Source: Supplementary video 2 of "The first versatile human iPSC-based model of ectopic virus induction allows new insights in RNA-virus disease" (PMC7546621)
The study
The authors made a human induced pluripotent stem cell line (SFS.1-CVB3ΔVP0-IRES-Venus) carrying a non-infectious Coxsackievirus B3 genome, mutated in its capsid-coding part, under a doxycycline-inducible Tet-On promoter and linked to a fluorescent Venus reporter. They differentiate the cells into ventricular-like cardiomyocytes, which grow as a monolayer, and compare induced with non-induced cultures.

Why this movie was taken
It belongs to the tests of whether viral gene expression affects cardiomyocyte activity. According to the text, it shows cardiomyocytes induced for 21 days (doxycycline 2 µg/ml); Supplementary video 1 shows the generated cardiomyocytes, without mention of induction. Single panel with a brown-yellow tint; it appears to be transmitted light, with no fluorescent marker evident, so colour should not be read as a reporter. No labels, clock or scale bar are visible in the frames supplied. Frame interval, playback speed and magnification are not stated; beating rates in the study were reported at 25 °C. The clone is probably #9, but this is not stated for the movie.

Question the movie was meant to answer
What contractile activity, if any, does the induced culture show, and what are its rate, rhythm and spatial extent?

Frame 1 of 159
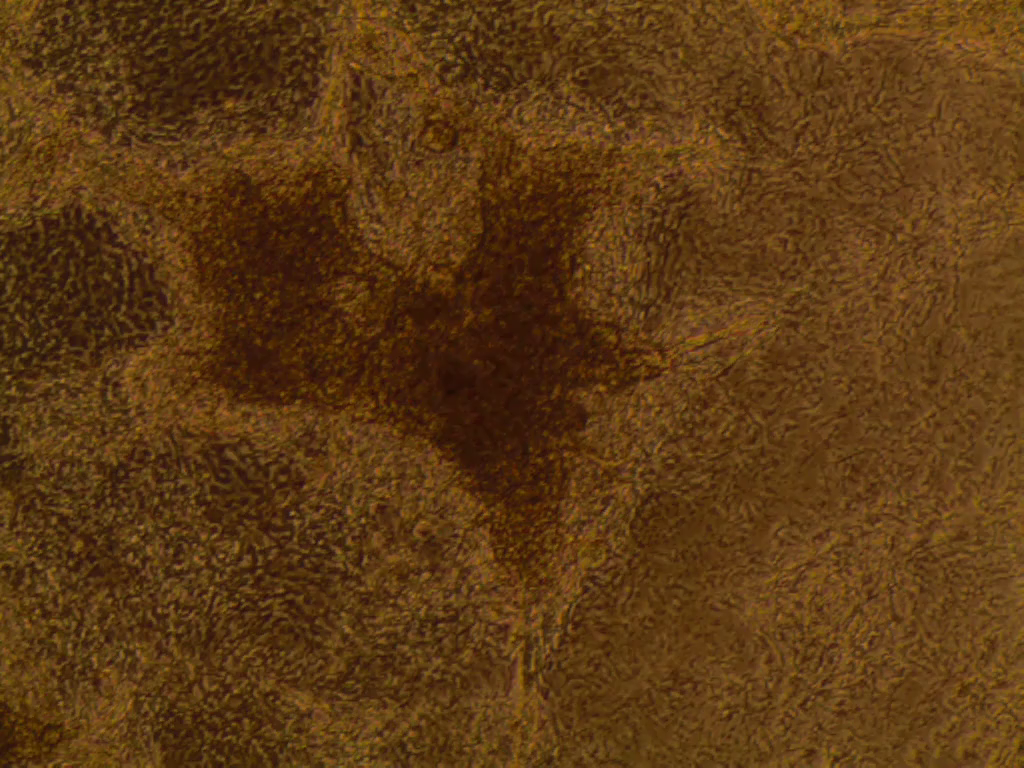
The culture is a sheet of human iPSC-derived, ventricular-like cardiomyocytes, and after 21 days of doxycycline it still covers the field as a continuous, crowded layer. Part of it has piled up into a thick, branched mass that blocks much of the transmitted light. The arms of this mass taper into fine strands running into the thinner surrounding sheet, as if cells or matrix were stretched between anchor points; that suggests tension, probably built up by contracting cells, though stromal cells could also pull.

In cardiomyocytes generally, spontaneous depolarisation opens calcium channels, calcium released from the sarcoplasmic reticulum makes the sarcomeres shorten, and gap junctions pass the excitation on, so that coupled cells twitch together. Here doxycycline switches on a capsid-mutated Coxsackievirus B3 genome, which can make viral proteins but no infectious particles. In other work, the viral protease 2A cleaves dystrophin, weakening the link between cytoskeleton and membrane, so force or coupling could suffer without spreading infection.

I see no widespread rounding or detachment, so there is no obvious mass cell death, but at this scale individual borders and sarcomeres are unresolved. One still frame cannot show beating; the test is whether the mass and sheet shorten rhythmically, and together.

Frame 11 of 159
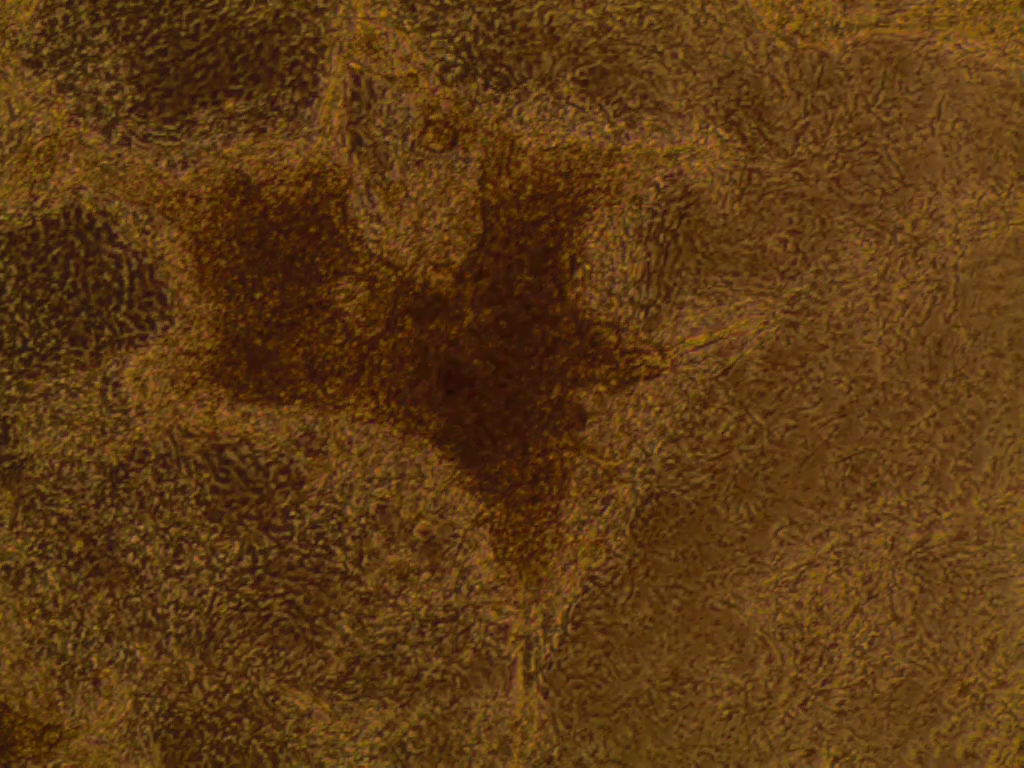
The cardiomyocyte culture rests for about ten frames and then shows the first sign of movement. Up to frame 10 the thick mass keeps its outline, its arms stay the same length and the anchoring strands neither shorten nor slacken. In frame 11 the lower lobe and the strand below it shift very slightly toward the core, while a separate patch of tissue at the field margin on the lower-lobe side slides outward. The other arms and the thin sheet have not moved.

The still stretch fits diastole, when cytosolic calcium is low and myosin is largely held off actin. The late movement may be the start of a contraction: two places shift in different directions while the rest of the field stays put, which stage drift would not do. Its early and local onset would then suggest excitation entering from the lower-lobe side, but the shift is much smaller than a cell and needs to grow and reverse before it counts as a beat.

Nothing here yet implicates viral proteins.

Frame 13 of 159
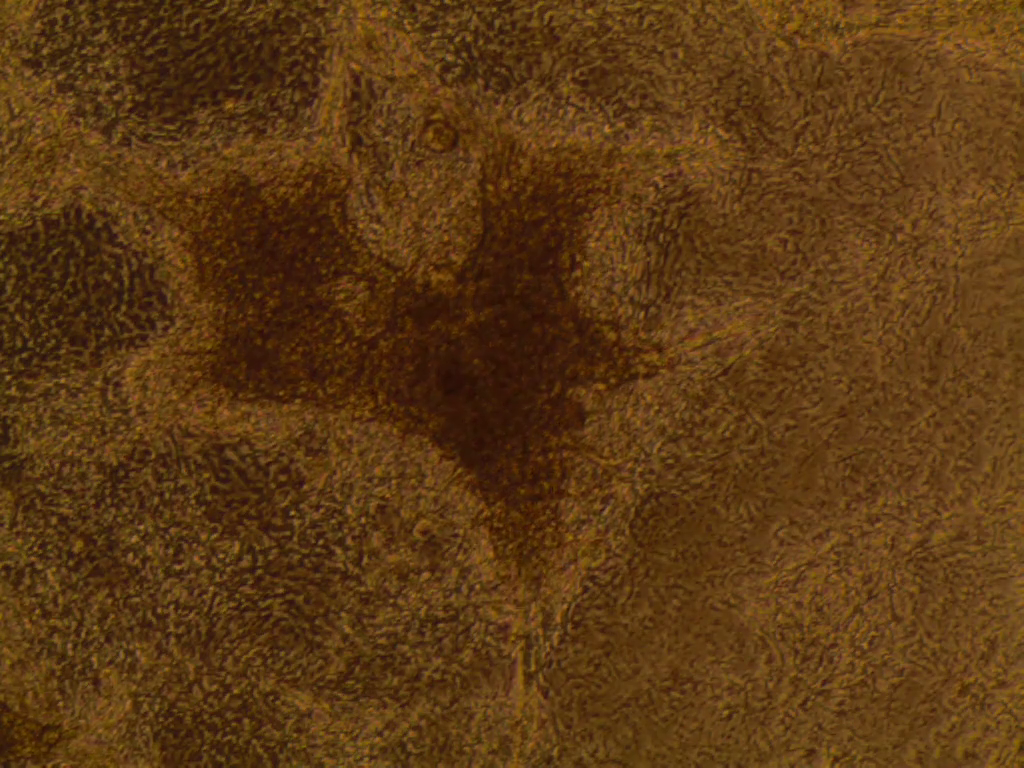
The thick cardiomyocyte mass contracts. Between frames 12 and 13 the lower lobe is drawn toward the core, the short side arm and its anchoring strand are pulled inward, and both corners of the left arm move toward the middle; the upper arm begins to follow. Movements from several sides converge on the core, so this is shortening of the tissue and not drift of the dish. The dense core spot and the flank bulge shift too, by about half as much as the arms.

This is what excitation-contraction coupling should produce in a tethered tissue: depolarisation admits calcium, the sarcoplasmic reticulum releases more, and myosin pulls the arms in against their strands. The lower lobe and the marginal patch on its side had already stirred at frame 11, while the upper arm still lags, so activation probably spreads through gap junctions from the lower-lobe side.

The induced culture therefore contracts after 21 days of doxycycline. The wide thin sheet away from the mass stays still.

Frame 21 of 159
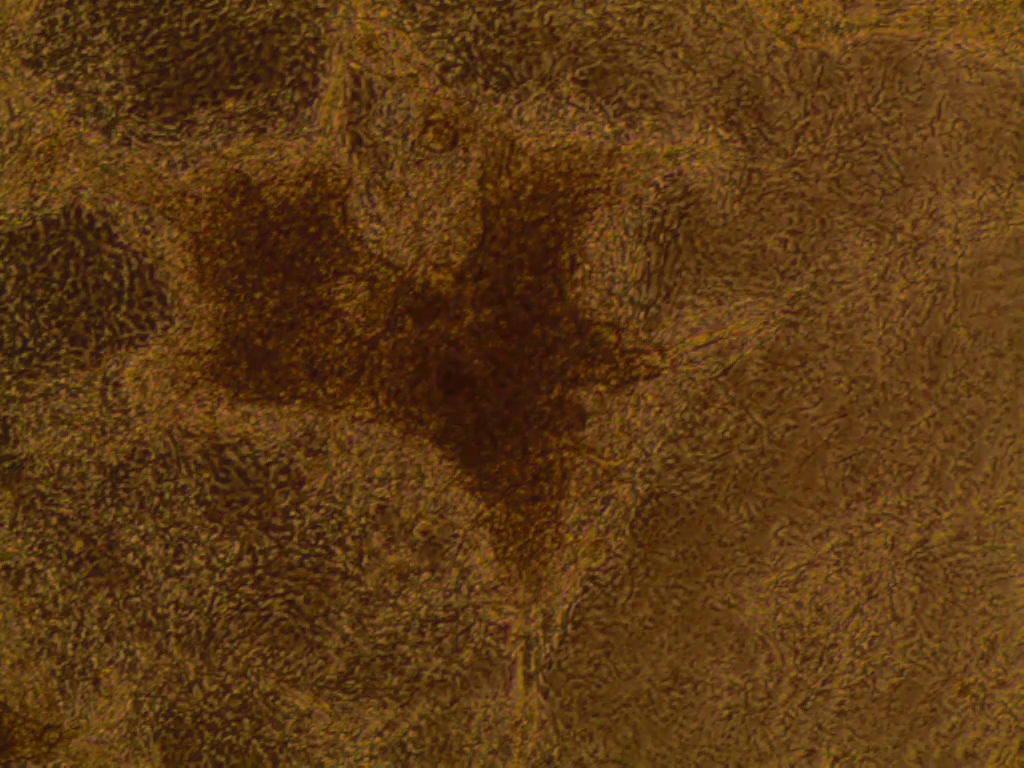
The mass completes its contraction, relaxes fully and starts again. The upper arm reaches its greatest inward pull at frames 15-16, when the lower lobe is already lengthening; the rounded body above the mass is carried along, and marginal tissue beyond the left arm is drawn outward at the same time. By frame 17 most of the shortening is gone, and by frames 19-20 the arms and anchoring strand are back at their resting places.

This reversal confirms a beat. As SERCA and the sodium-calcium exchanger lower calcium, cross-bridges detach, and the stretched strands and matrix can pull the arms out again. At the peak the ends of the upper arm and lower lobe have approached by only about 0.7% of their separation, so the visible shortening is small.

Tissue at the far margin beyond the upper arm twitches last, around frame 18, when the mass has nearly relaxed. It is therefore not dragged by the mass; a wave of excitation probably reaches it late. In frame 21 the lower lobe and the marginal patch on its side move once more.

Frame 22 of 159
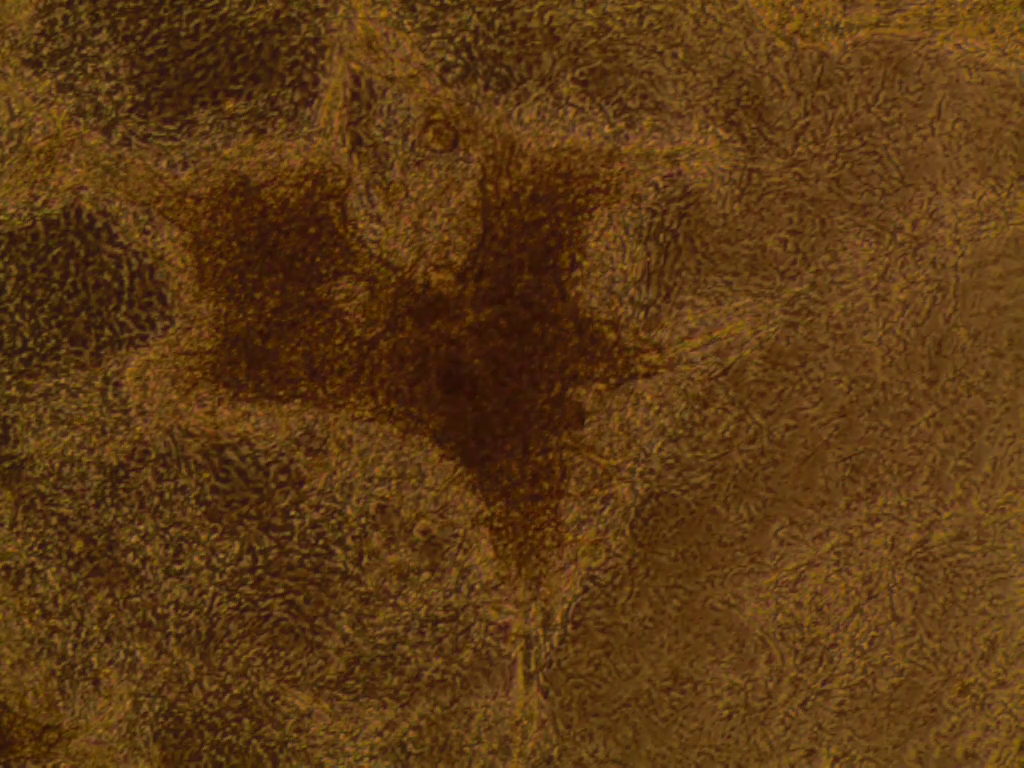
The thick cardiomyocyte mass contracts for a second time, nine frames after the first. The lower lobe, side arm and left arm are drawn toward the core again and the anchoring strand is tugged inward, with about the same reach as before; the upper arm has begun to move but still lags. The paler tip of the side arm comes from tissue pulled back toward the core.

The order repeats that of the first beat: the lower lobe and the marginal tissue on its side moved one frame earlier, then the bulk of the mass. Two beats with the same sequence argue for coupled cells activated by a common source, probably on or beyond the lower-lobe side, and against scattered cells twitching independently. The culture had returned to rest in between, so calcium must have been cleared far enough for the arms to be stretched out fully.

The thin sheet away from the mass stays still. It may be firmly attached to the stiff dish, weakly contractile or not myocyte; its stillness does not tell which.

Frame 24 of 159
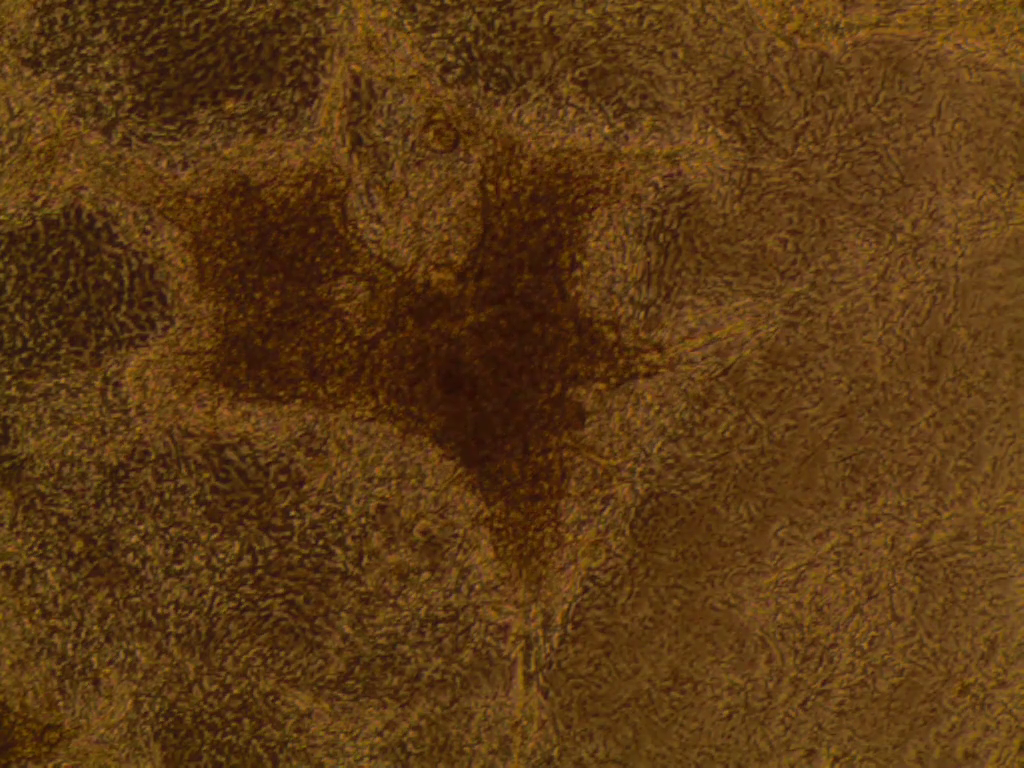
The second contraction reaches its peak and is held. The upper arm and the rounded body above the mass move in to their furthest point, slightly beyond that of the first beat, and marginal tissue beyond the left arm is drawn outward with them. The lower lobe and the marginal patch on its side are already relaxing. The strand and side arm remain pulled in, and between frames 23 and 24 nothing changes.

Early relaxation at one end while the other is still shortening fits a wave of activation crossing the mass. Cells excited first have begun clearing calcium while those excited later are still forming cross-bridges. The ends of the mass have approached by roughly 0.9% of their separation.

The stillness of these last two frames is therefore sustained shortening, not rest. It could also come partly from a repeated picture, since the movie advances in uneven steps, so the duration of the plateau should not be read as a property of the cells.

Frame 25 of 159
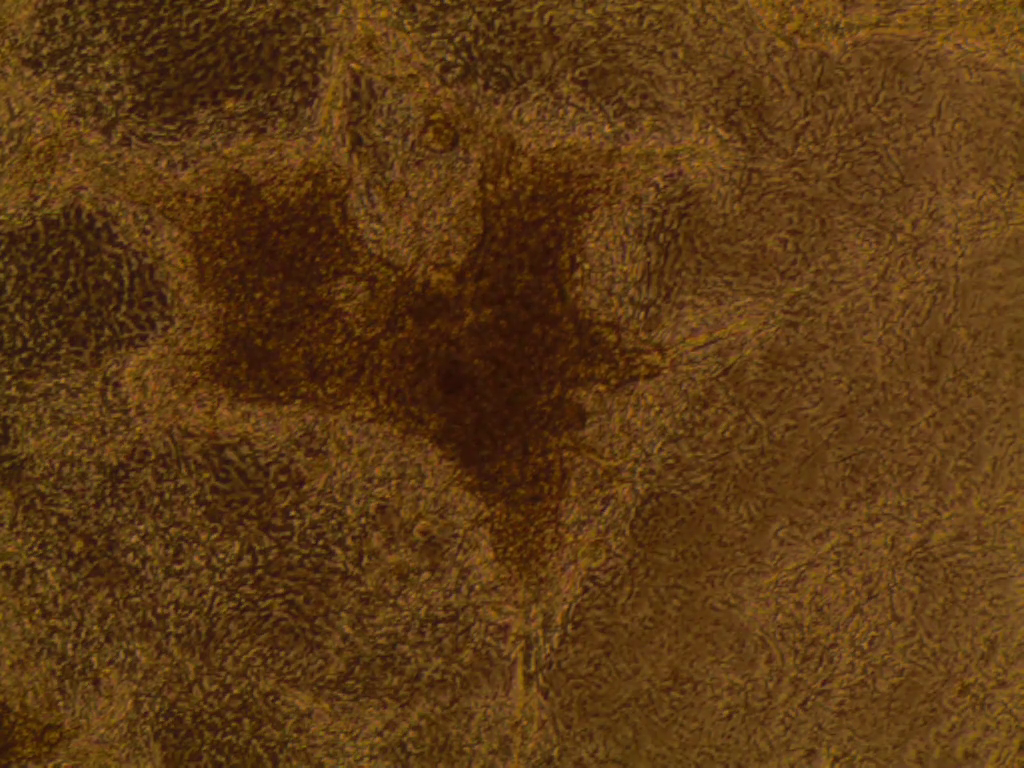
The thick cardiomyocyte mass is relaxing from its second beat. In this one frame the upper arm, lower lobe, side arm and anchoring strand move outward and give back roughly 60-70% of their shortening, and the rounded body above the mass and the dense core spot swing back with them. The paler, more speckled arm tips show tissue extending again.

As calcium is pumped back and cross-bridges detach, the stretched strands and matrix can restore the length. The recovery is still incomplete, so some cells may remain active, or viscous drag in the thick tissue may slow the return. The marginal tissue beyond the left arm recovers at the same stage, a little behind the lower lobe, as in the first beat.

Two full cycles of shortening and recovery now establish that the induced culture beats. The main contractions began nine frames apart, at frames 13 and 22, but two beats cannot define a rhythm and the frame interval is unknown.

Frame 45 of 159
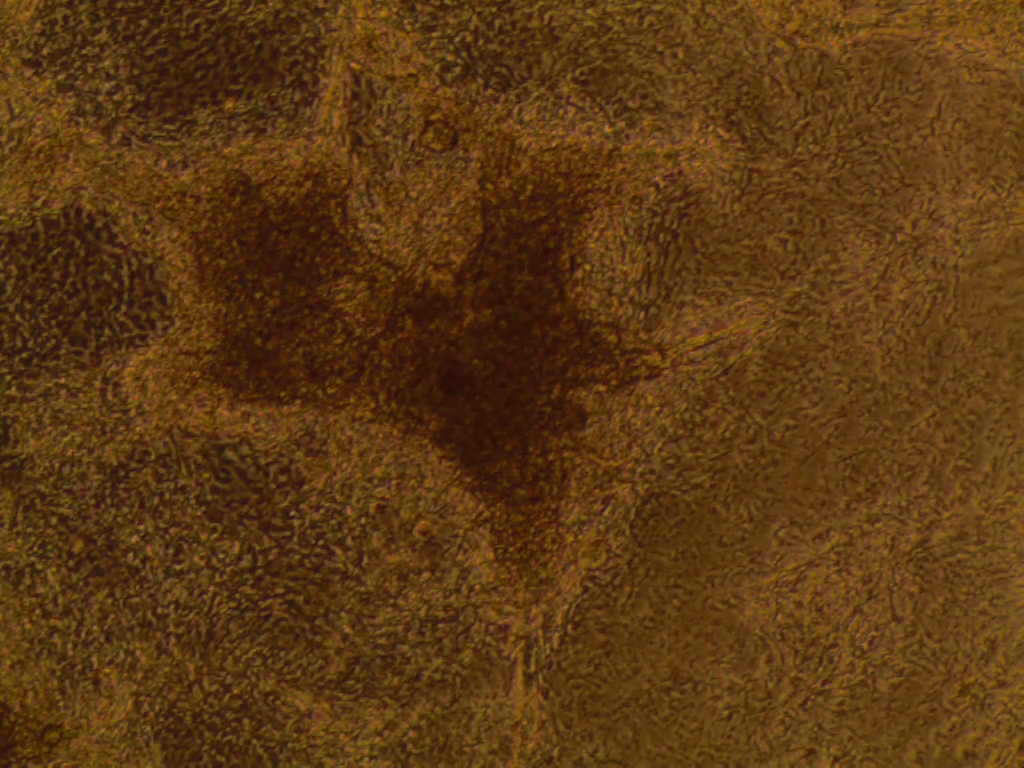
The mass finishes relaxing and then rests. The arms, core and anchoring strand are close to their resting positions by frame 27 and stay there. At that point tissue at the far margin beyond the upper arm is pulled outward, away from the mass, and it relaxes by about frames 31-33. After that no part of the field shows coordinated movement up to frame 45.

The late marginal twitch follows the second beat as a similar one followed the first. It occurs when the mass is already long again, so it is an active contraction of other tissue, probably reached by the same excitation after a delay, and not a mechanical drag. Contraction in this culture is therefore not confined to the central mass.

The first two beats began nine frames apart, so a third might have come near frame 31; none did. A paired beat followed by a pause could mean an unstable pacemaker, a blocked impulse or one triggered extra beat. Movement alone does not separate these, nor show a viral effect.

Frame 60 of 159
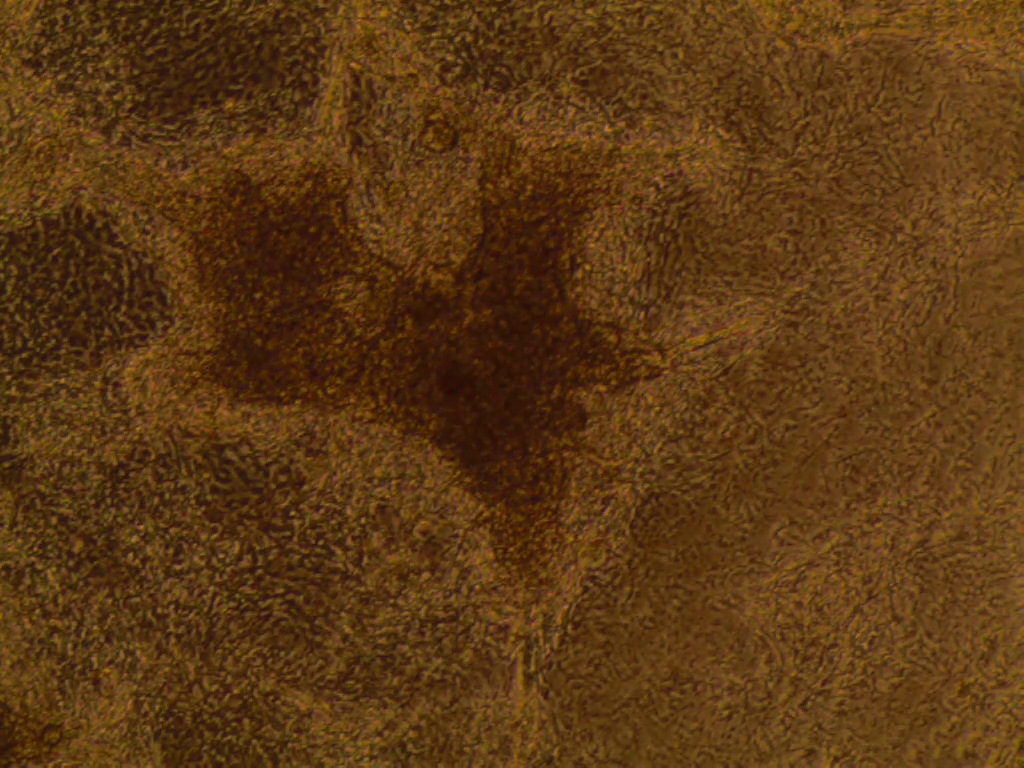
The thick cardiomyocyte mass stays at rest for another fifteen frames. The dense core and flank bulge keep their places, and the strand anchoring the side arm, which was tugged in both earlier beats, holds its length. The striped tissue in the pocket between the upper and side arms, which moved a little with those beats, is also still.

This is a real pause: the same places that moved clearly in the two beats now show no shift, and the marginal tissue that led each beat is quiet too. Excitation is therefore probably not starting, or not reaching this field, rather than arriving and failing to produce force. A mostly inactive pacemaker region outside the field would look the same.

The pause already exceeds the nine-frame spacing of the first two beats several times over, so that spacing was not a steady rhythm. Cooling slows spontaneous depolarisation in iPSC-derived cardiomyocytes (PMC10098744), so long pauses need not involve viral proteins.

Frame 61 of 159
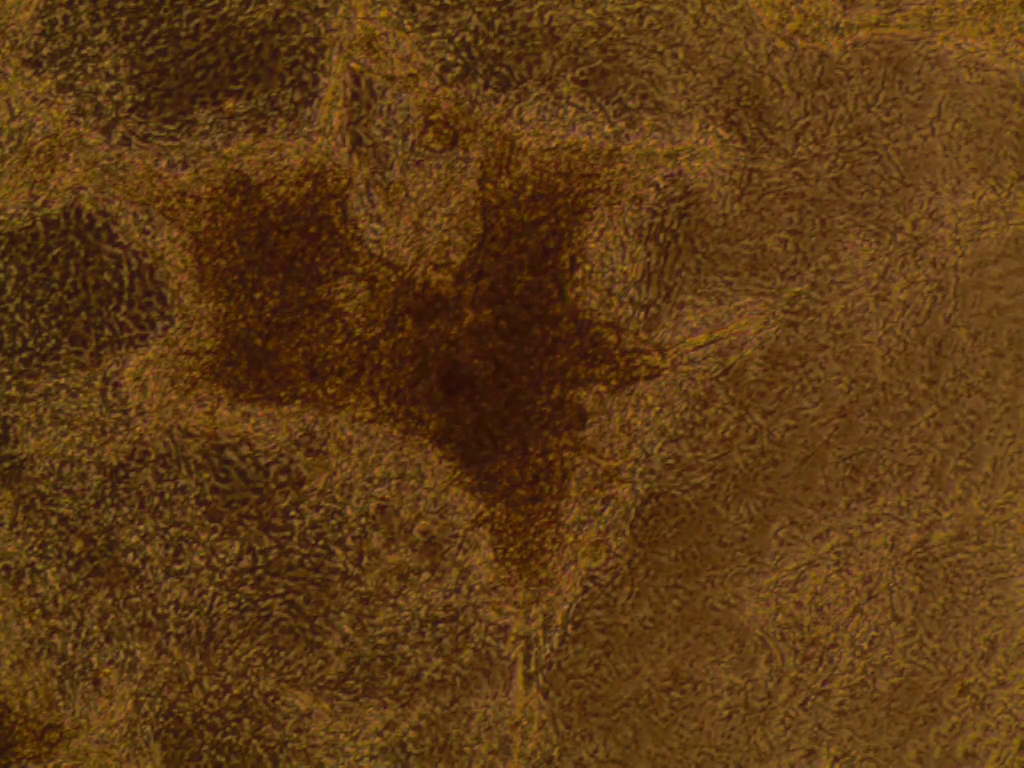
The cardiomyocyte culture shows no contraction in this single frame. Fine texture is redrawn across the thin sheet and the mass, but the arms, the core and the marginal tissue keep their positions, and the anchoring strand holds its length and angle. In the two earlier beats such a change of texture came with inward movement of the arms, which is absent here.

The cells are probably still in diastole, with low calcium and the arms held out by the strands and surrounding matrix. One frame adds little to the length of the pause and does not show whether viral proteins affect excitation or force.

